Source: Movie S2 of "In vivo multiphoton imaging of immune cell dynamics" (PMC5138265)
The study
The authors review live imaging of immune cells and include their own intravital multiphoton recordings from a mouse model of contact dermatitis.

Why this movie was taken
It shows multicolor imaging of T cells and dendritic cells in inflamed skin. Ovalbumin-reactive CD4+ T cells (tdTomato plus EGFP, pink to purple) and CD8+ T cells (tdTomato, red) were transferred into an Xcr1-gfp/+ CD11c-YFP mouse, in which XCR1+ dendritic cells are light blue and other dendritic cells green. The scattered green epidermal cells are mostly Langerhans cells. The mouse was immunized with ovalbumin plus poly(I:C), injected with ovalbumin in the foot skin four days later, and imaged there under anesthesia seven days after that. Single panel: projection of four z-slices of the epidermis, 12–21 µm deep. Excitation 910 nm; scale bar 80 µm. The recording lasted 2 h; 121 frames fit one per minute, so the printed clock (ending 00:02:00) seems to show minutes as seconds.

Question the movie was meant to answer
Where are the T cells and dendritic cells at the level of the epidermis, and how do their positions and movements change over the recording?

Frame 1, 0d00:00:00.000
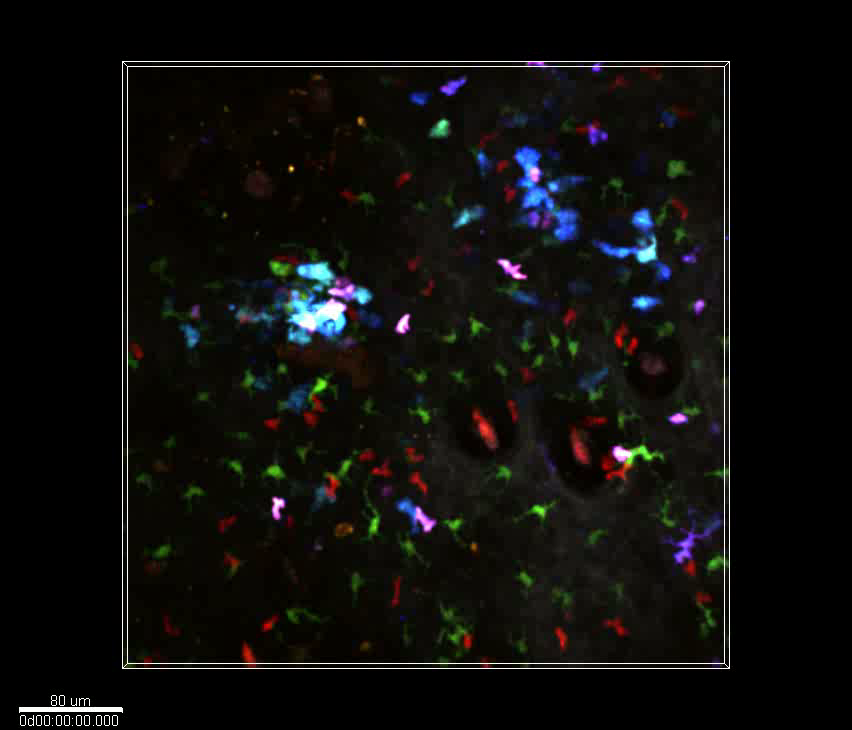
The skin's epidermis is a keratinocyte sheet surveyed by Langerhans cells, which extend dendrites between the keratinocytes and sample antigen. XCR1+ dendritic cells normally sit mainly in the dermis and specialize in cross-presenting antigen to CD8+ T cells. Here, ovalbumin plus poly(I:C) immunization should have primed the transferred ovalbumin-reactive T cells, and ovalbumin injected into the foot then gave effector cells a reason to enter this skin. Seven days after that injection, the recording asks who occupies the epidermal level and who moves.

Both T cell types are already present, but in different arrangements. The tdTomato-only CD8+ T cells are dispersed singly or in small groups among the CD11c-YFP+ Langerhans cells, and many are elongated or irregular, a shape compatible with crawling between keratinocytes. CD4+ T cells, carrying tdTomato and EGFP, are fewer; some are isolated, while others lie within dense groups of XCR1+ dendritic cells. Such groups are probably local sites of antigen presentation or chemokine-driven recruitment, though the z-projection cannot prove contact. The elongated bright bodies inside dark ovals are probably autofluorescent hair shafts in follicles, not T cells. One frame cannot show which cells are migrating and which are arrested.

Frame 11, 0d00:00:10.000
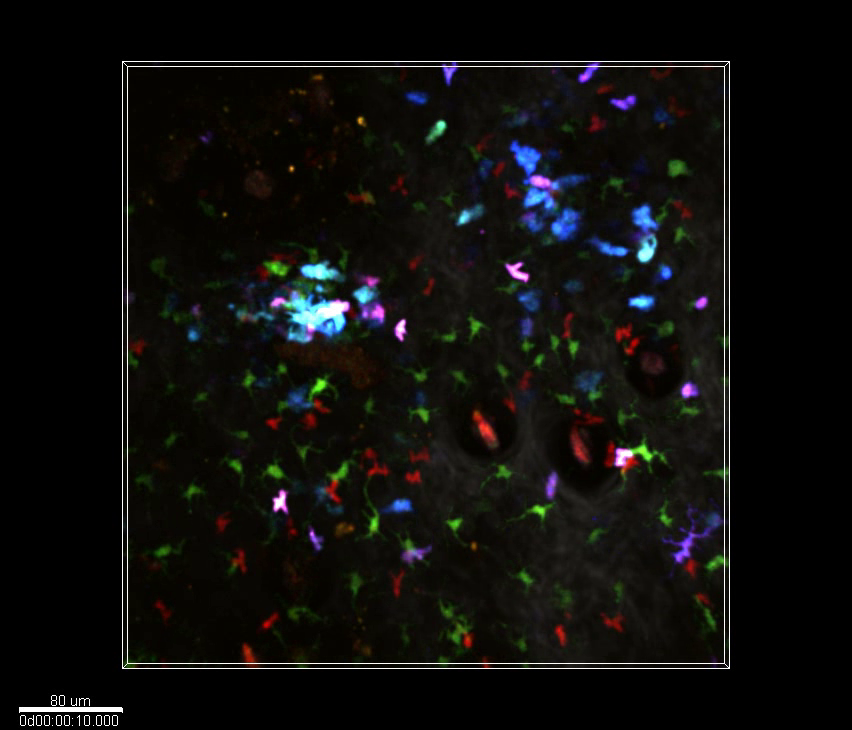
Over these ten minutes the two T cell populations behave differently. Several CD4+ T cells migrate. One leaves the XCR1+ dendritic cell it lay against and travels roughly 25 µm, ending over a Langerhans cell, so that encounter was brief. Two others cover similar distances, about 2–3 µm/min, and more come into view beside a follicle and among the Langerhans cells, probably by crawling up from deeper layers. At the edge of the large XCR1+ cluster, CD4+ cells change places while the cluster persists, which fits serial scanning more than stable arrest.

Not all CD4+ cells roam: a few bright ones, including one against a Langerhans cell near a follicle, only change shape. Most CD8+ T cells likewise stay within about a cell length while extending and retracting protrusions, perhaps confined between keratinocytes or held by adhesion, as described for epidermal resident-memory cells. Langerhans cell bodies barely move, so tissue drift cannot explain the T cell displacements.

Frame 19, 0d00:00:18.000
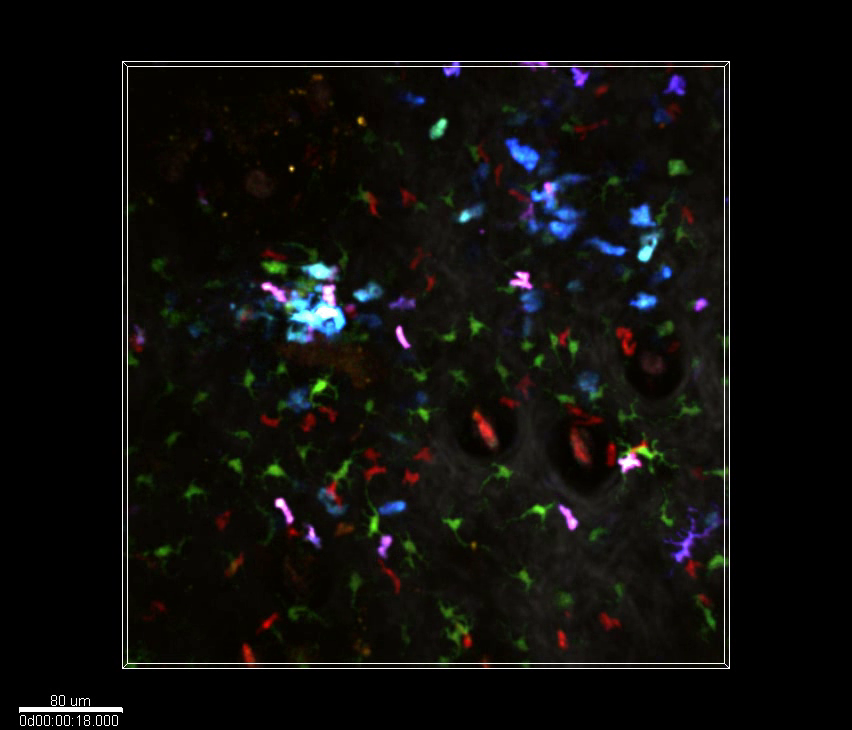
CD4+ T cells keep making short visits and moving on, supporting scanning over stable arrest. The cell that had reached a Langerhans cell stays a few minutes, then crawls about 20 µm away. Another pulls out of the edge of the large XCR1+ cluster and elongates beside it, while the core dendritic cells hold their places. Near a follicle, a CD4+ cell passes a Langerhans cell and covers nearly 30 µm; the fastest, near the upper cluster, goes about 40 µm (5 µm/min). A CD4+ cell beside another follicle fades out, probably by changing depth.

Motility varies within the population: two bright CD4+ cells stretch into rods but advance less than a cell length, and the one against a Langerhans cell by a follicle is still there, reshaping. Retained antigen could cause that longer stay, but contact alone does not show recognition. Most CD8+ T cells still probe locally among stationary Langerhans cells, so their confinement now spans 18 minutes.

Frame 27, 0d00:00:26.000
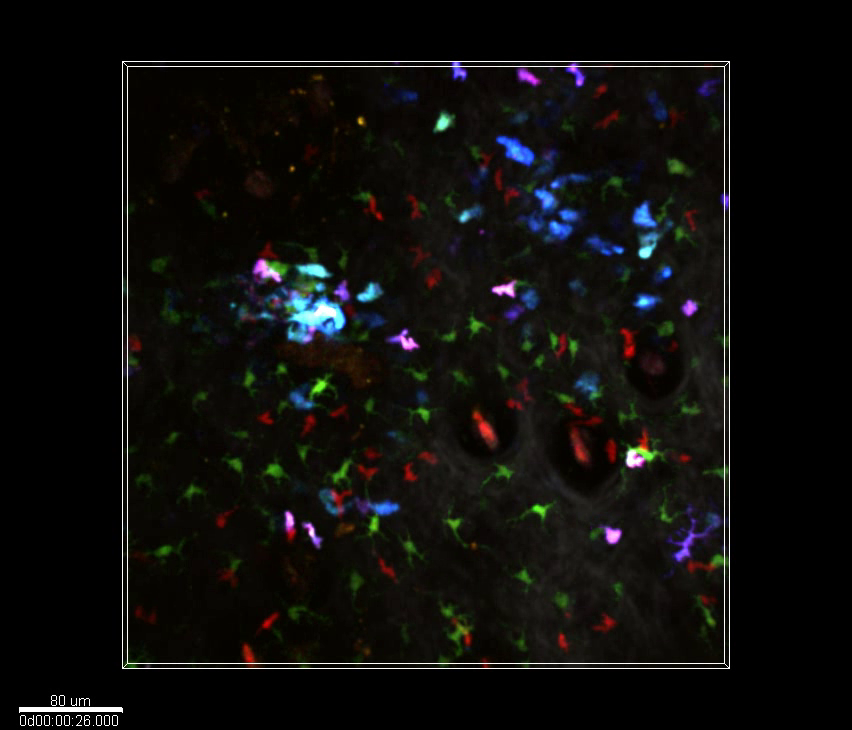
CD4+ T cells continue their search, and one now visits two antigen-presenting cell types in sequence. It crawls onto a Langerhans cell, overlaps it for about three minutes, then leaves and ends dimmer beside an XCR1+ dendritic cell, about 35 µm from its start. It has probably also moved deeper. Below the follicles another CD4+ cell covers a similar distance (4–5 µm/min), going from elongated to compact. A dim CD4+ cell comes up against a brighter one near the large cluster, so paths also cross between T cells, though projection may exaggerate contact.

CD4+ cells rearrange around the large cluster while its dendritic core stays, and those in the upper XCR1+ cluster disappear, leaving or changing depth. By contrast, the CD4+ cell held at the perifollicular Langerhans cell rounds up but remains, now for some 26 minutes, which favors a longer-lived interaction there.

Most CD8+ cells again reshape locally, consistent with confined surveillance.

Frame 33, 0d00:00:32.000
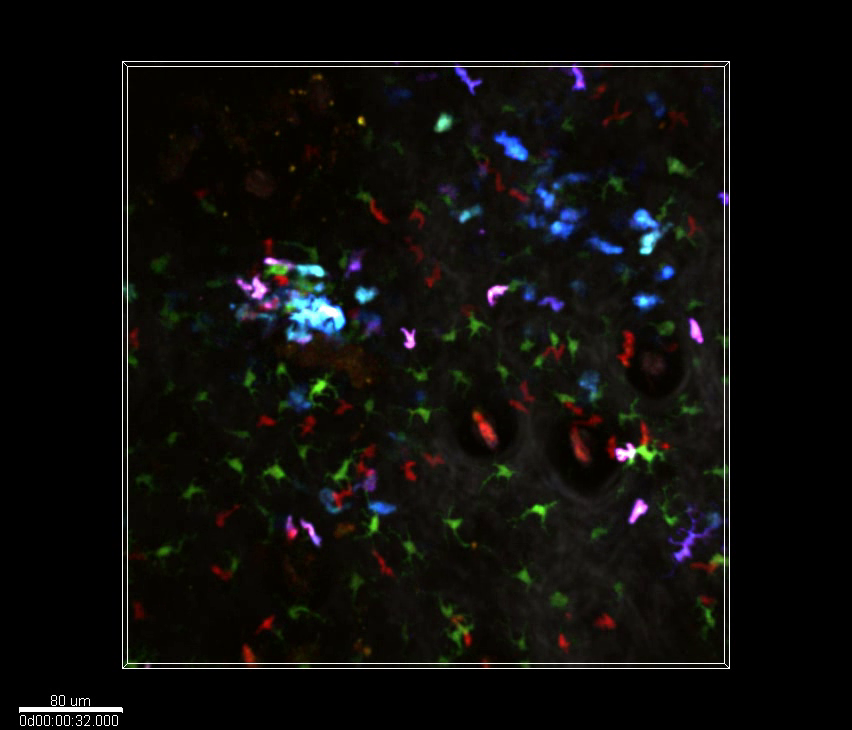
The CD4+ T cells keep scanning, and short visits to XCR1+ dendritic cells recur. Between the upper XCR1+ cluster and the follicles, a dim CD4+ cell brightens as it reaches an XCR1+ dendritic cell, overlaps it for about four minutes, then emerges on the far side, nearly 30 µm from where it was (5 µm/min). The CD4+ cell that had gone from a Langerhans cell to another XCR1+ cell also leaves within about two minutes, passes a CD8+ cell and ends about 20 µm away. Another, below the follicles, elongates as it resumes crawling at 4–5 µm/min. The dim CD4+ cell that met a brighter one draws back toward the large cluster, so that contact was brief too.

This cluster starts to fill. A CD4+ cell leaves its edge and travels over 20 µm, and a bright mass of CD4+ signal separates into two bodies, more likely overlapping cells parting than a division, yet CD4+ signal on the outer flank roughly doubles and CD8+ signal appears there. The dendritic core again stays.

The perifollicular CD4+ cell slides from over its Langerhans cell to beside it, reaching toward a CD8+ cell at the follicle margin. They still appear to touch after 32 minutes, so this long contact is mobile rather than rigidly arrested. Most CD8+ cells only reshape locally.

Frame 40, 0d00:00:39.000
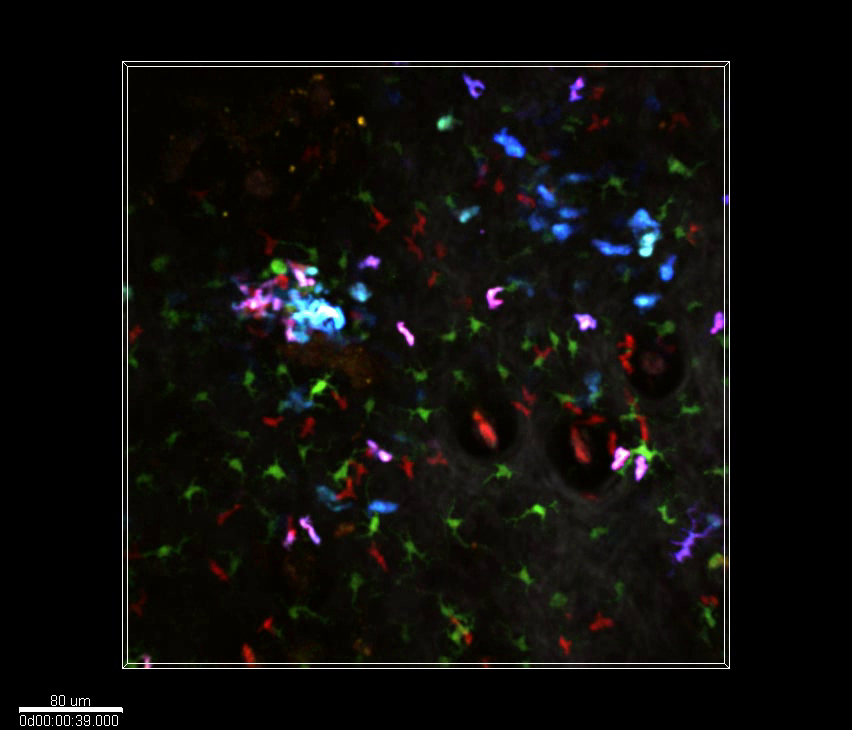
A second CD4+ T cell now joins the perifollicular Langerhans cell that has held one for more than half an hour. The cell crawling below the follicles covers about 35 µm in seven minutes, most of it in the first four, then slows and elongates beside the Langerhans cell while the first CD4+ cell stays on its follicle side. Slowing on arrival fits a local stop cue, such as retained ovalbumin peptide on MHC class II or a chemokine near the follicle, but a chance crossing is still possible.

Elsewhere, the CD4+ cell that crossed the XCR1+ dendritic cell travels another 30 µm and brightens, as does one among the lower CD8+ cells, so both are probably moving up into the imaged slices.

T cells are also accumulating at the large cluster. CD4+ signal there rises by about half and CD8+ signal roughly doubles, mostly on the outer flank, while CD4+ cells rearrange along the upper edge and the dendritic core persists. Local recruitment or retention is likely, although cells entering from deeper layers would look the same. Other bright CD4+ cells only bend or stretch in place, and most CD8+ cells still probe locally.

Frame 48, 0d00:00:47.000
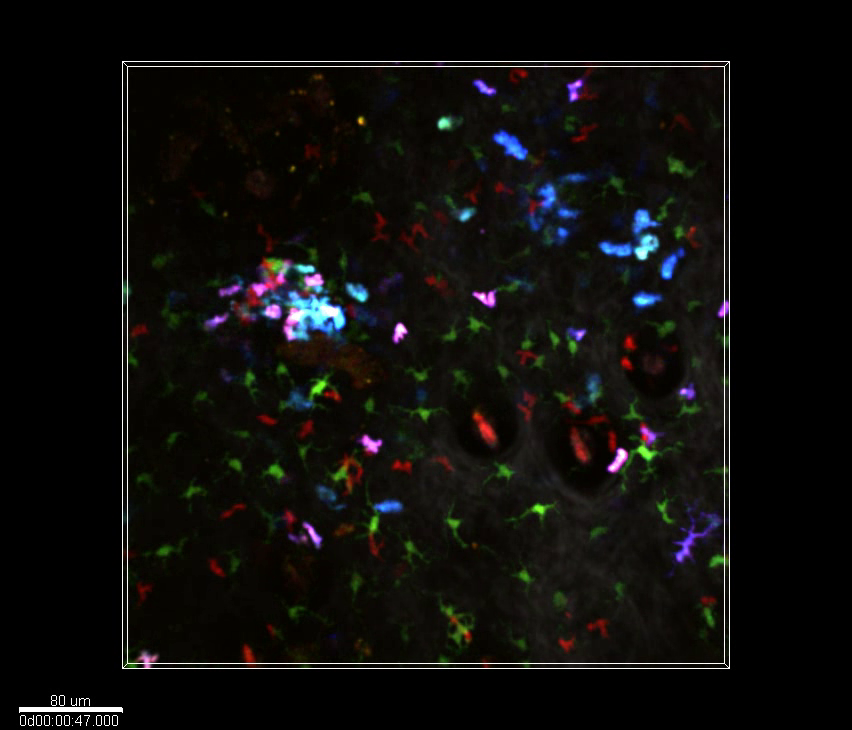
The second CD4+ T cell does not settle at the perifollicular Langerhans cell, so its slowing on arrival was a pause rather than a lasting arrest. Over roughly the last four minutes it narrows, crawls across the Langerhans cell and ends about 25 µm away, dimmer and beside a CD8+ cell; it has probably also changed depth. The first CD4+ cell stays on the follicle side and lengthens, now less clearly touching the Langerhans cell body. Its 47-minute stay could therefore reflect retention by the follicle niche as much as antigen recognition.

CD4+ cells also continue to exchange with other layers. One stretches above the follicles, then shrinks and dims near Langerhans cells, another fades beside the large XCR1+ cluster, and a new one appears beside a follicle in the final minutes.

The large cluster keeps its added T cells, and its CD8+ signal still grows. Two CD4+ cells spread outward from its outer edge, while at its top tdTomato-only CD8+ signal comes to overlap a CD11c-YFP+ cell, a possible contact. The dendritic core persists, but the XCR1+ cell at the cluster's top, large at the start, is now a thin, dim strip, perhaps moving deeper, so its dendritic cells are not all fixed. Most CD8+ cells still only reshape.

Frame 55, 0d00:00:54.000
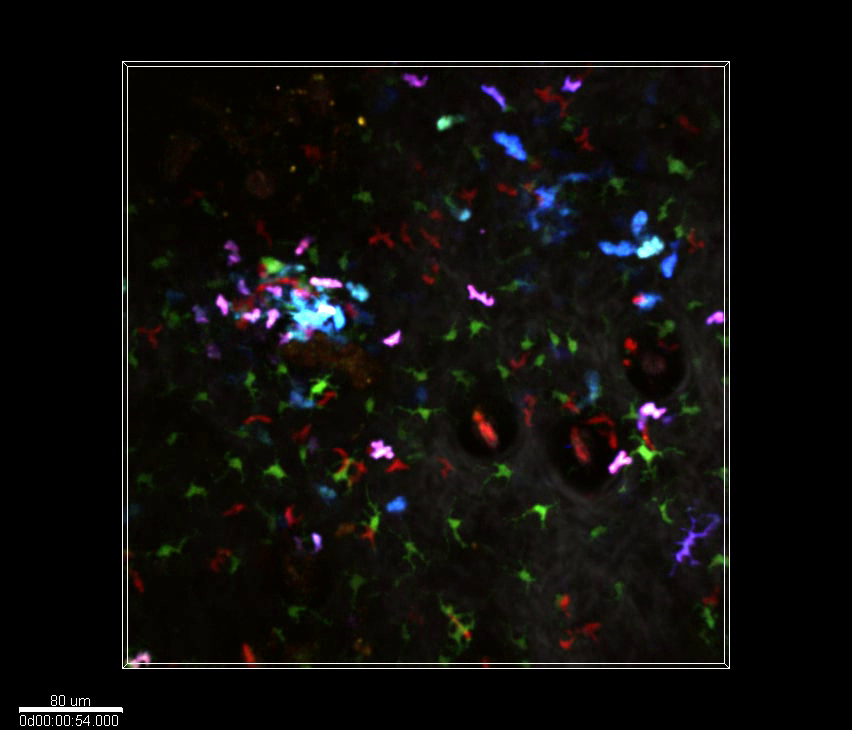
The large XCR1+ cluster is loosening at its margin: CD4+ T cells that were packed together now spread outward as separate, elongated bodies, and one pulls clear above the CD11c-YFP+ cell at its top. The dendritic core stays, so the cluster looks like a stable platform with a mobile T cell population. CD8+ signal no longer covers that CD11c-YFP+ cell and lies stretched below it, so the possible contact there was short.

A CD4+ cell beside the follicle brightens in place, then crawls about 30 µm in the last four minutes (roughly 7 µm/min, among the fastest yet). It meets the dimmer second CD4+ cell near the perifollicular Langerhans cell. A third CD4+ visitor strengthens the case for a local cue, though shared paths around the follicle could also explain it. The first CD4+ cell still reshapes at the follicle margin after 54 minutes.

CD8+ cells are not all confined: late in the interval, one appears against an isolated XCR1+ dendritic cell, probably from another depth. Cross-presentation there is possible but unproven.

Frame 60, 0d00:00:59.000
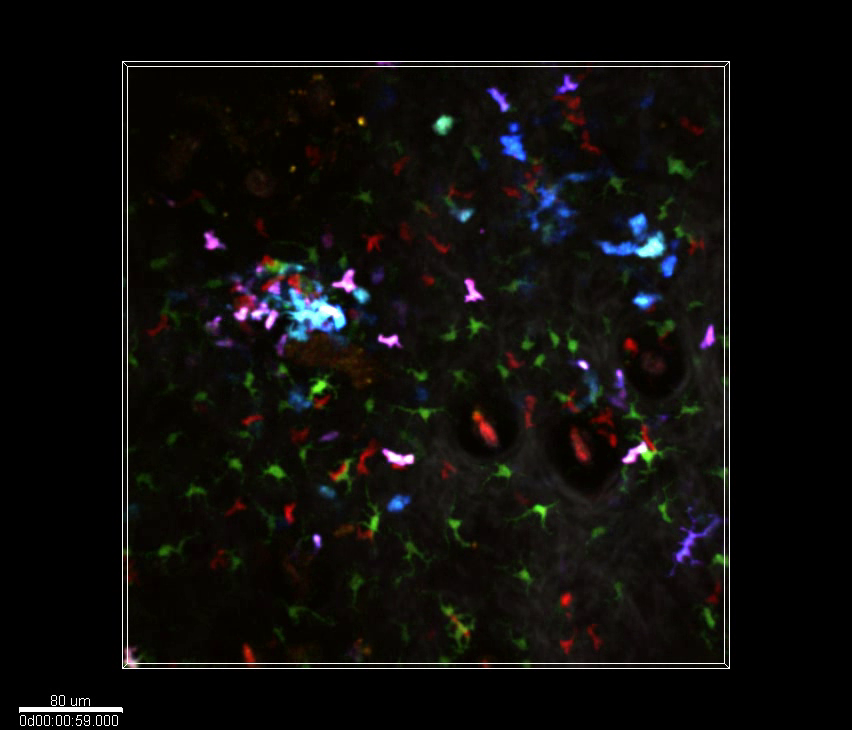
The perifollicular Langerhans cell looks like the anchor again: the long-staying CD4+ T cell crawls about 13 µm from the follicle margin back over its body. This return after 59 minutes weakens the follicle-only explanation and suggests a tethered, renewable interaction, with retained antigen one possible cause. The third CD4+ visitor does not stay. A CD4+ cell from that meeting stretches, dims and ends about 30 µm away toward the neighbouring follicle, probably deeper, while another brightens beside a nearby XCR1+ dendritic cell in the last minute, probably rising from below.

The CD8+ cell on the isolated XCR1+ dendritic cell is gone after about three minutes, too briefly to suggest stable engagement. At the large cluster, CD8+ signal again overlaps the CD11c-YFP+ cell, so visits there may recur. CD4+ cells keep dispersing: one moves about 15 µm out to a peripheral XCR1+ cell, another a similar distance from the opposite edge, as the dendritic core stays.

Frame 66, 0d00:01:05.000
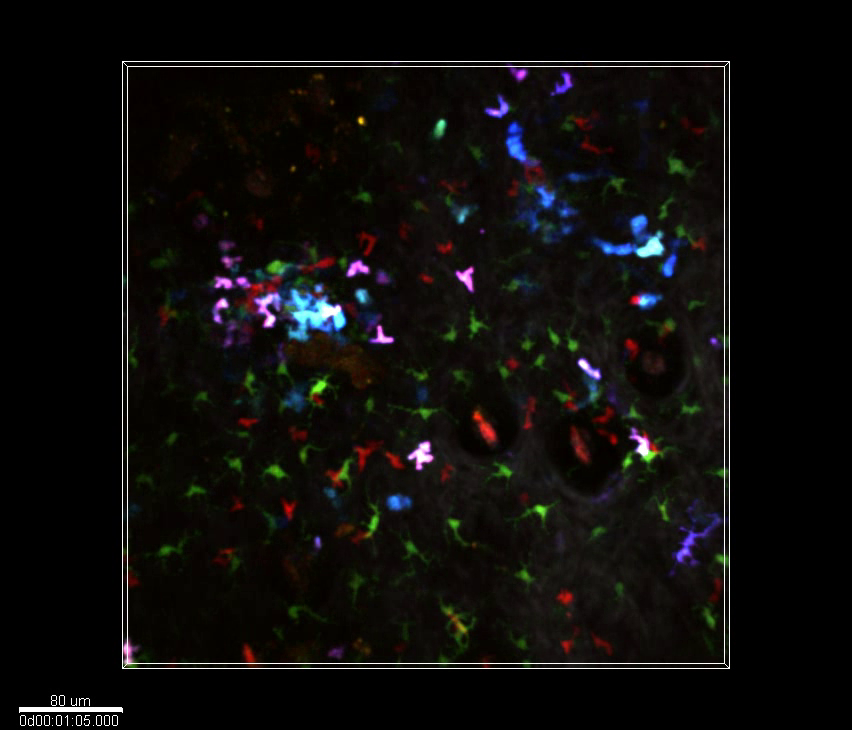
The CD4+ T cells now form a loose fringe around one flank of the large XCR1+ cluster. Several open a wider gap from the dendritic core, while two dimmer ones move out above them, and the isolated cell beyond fades, probably by changing depth. The core is unchanged, so loss of adhesion or local attraction may be releasing the T cells.

Confinement is not fixed either. A bright CD4+ cell that had mostly reshaped in place pulls off a CD8+ cell and crawls about 18 µm, going from a rod to a many-lobed body. That suggests a pause in a continuing search.

At the cluster's top, a CD8+ cell stretches past the CD11c-YFP+ cell, and another CD8+ cell appears against an isolated XCR1+ dendritic cell from about 63 minutes. By contrast, the perifollicular CD4+ cell remains on its Langerhans cell at 65 minutes, and the recently risen CD4+ cell lengthens along its XCR1+ neighbour, consistent with continued probing.

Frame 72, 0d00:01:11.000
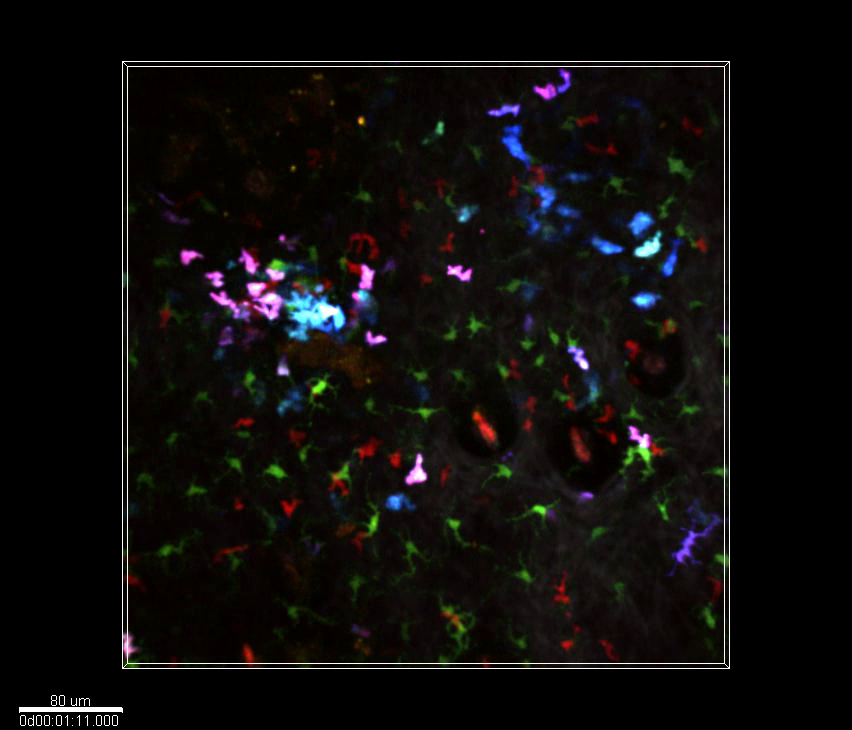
The CD4+ T cells at the large XCR1+ cluster are gathering again rather than dispersing, which weakens my suggestion that falling adhesion or attraction was releasing them. CD4+ signal there rises by about half in six minutes as several cells brighten along the flank, probably partly rising from below, and pack closer to the unchanged dendritic core, while one crawls outward and a dim one recedes. On the opposite side a CD4+ cell stretches down toward a small XCR1+ cell. A CD8+ cell apparently leaves the cluster's top and crawls about 25 µm (4 µm/min) to its side, so CD8+ cells can move as fast as CD4+ cells here.

The CD8+ visit to the isolated XCR1+ cell ended by about 68 minutes, again brief. The perifollicular CD4+ cell slides partly off its Langerhans cell toward the follicle yet stays beside it at 71 minutes, fitting a loose tether. Near the follicles, the CD4+ cell probing an XCR1+ cell shifts off along its process-like end, and new CD4+ signal appears below the cluster and at a follicle margin.

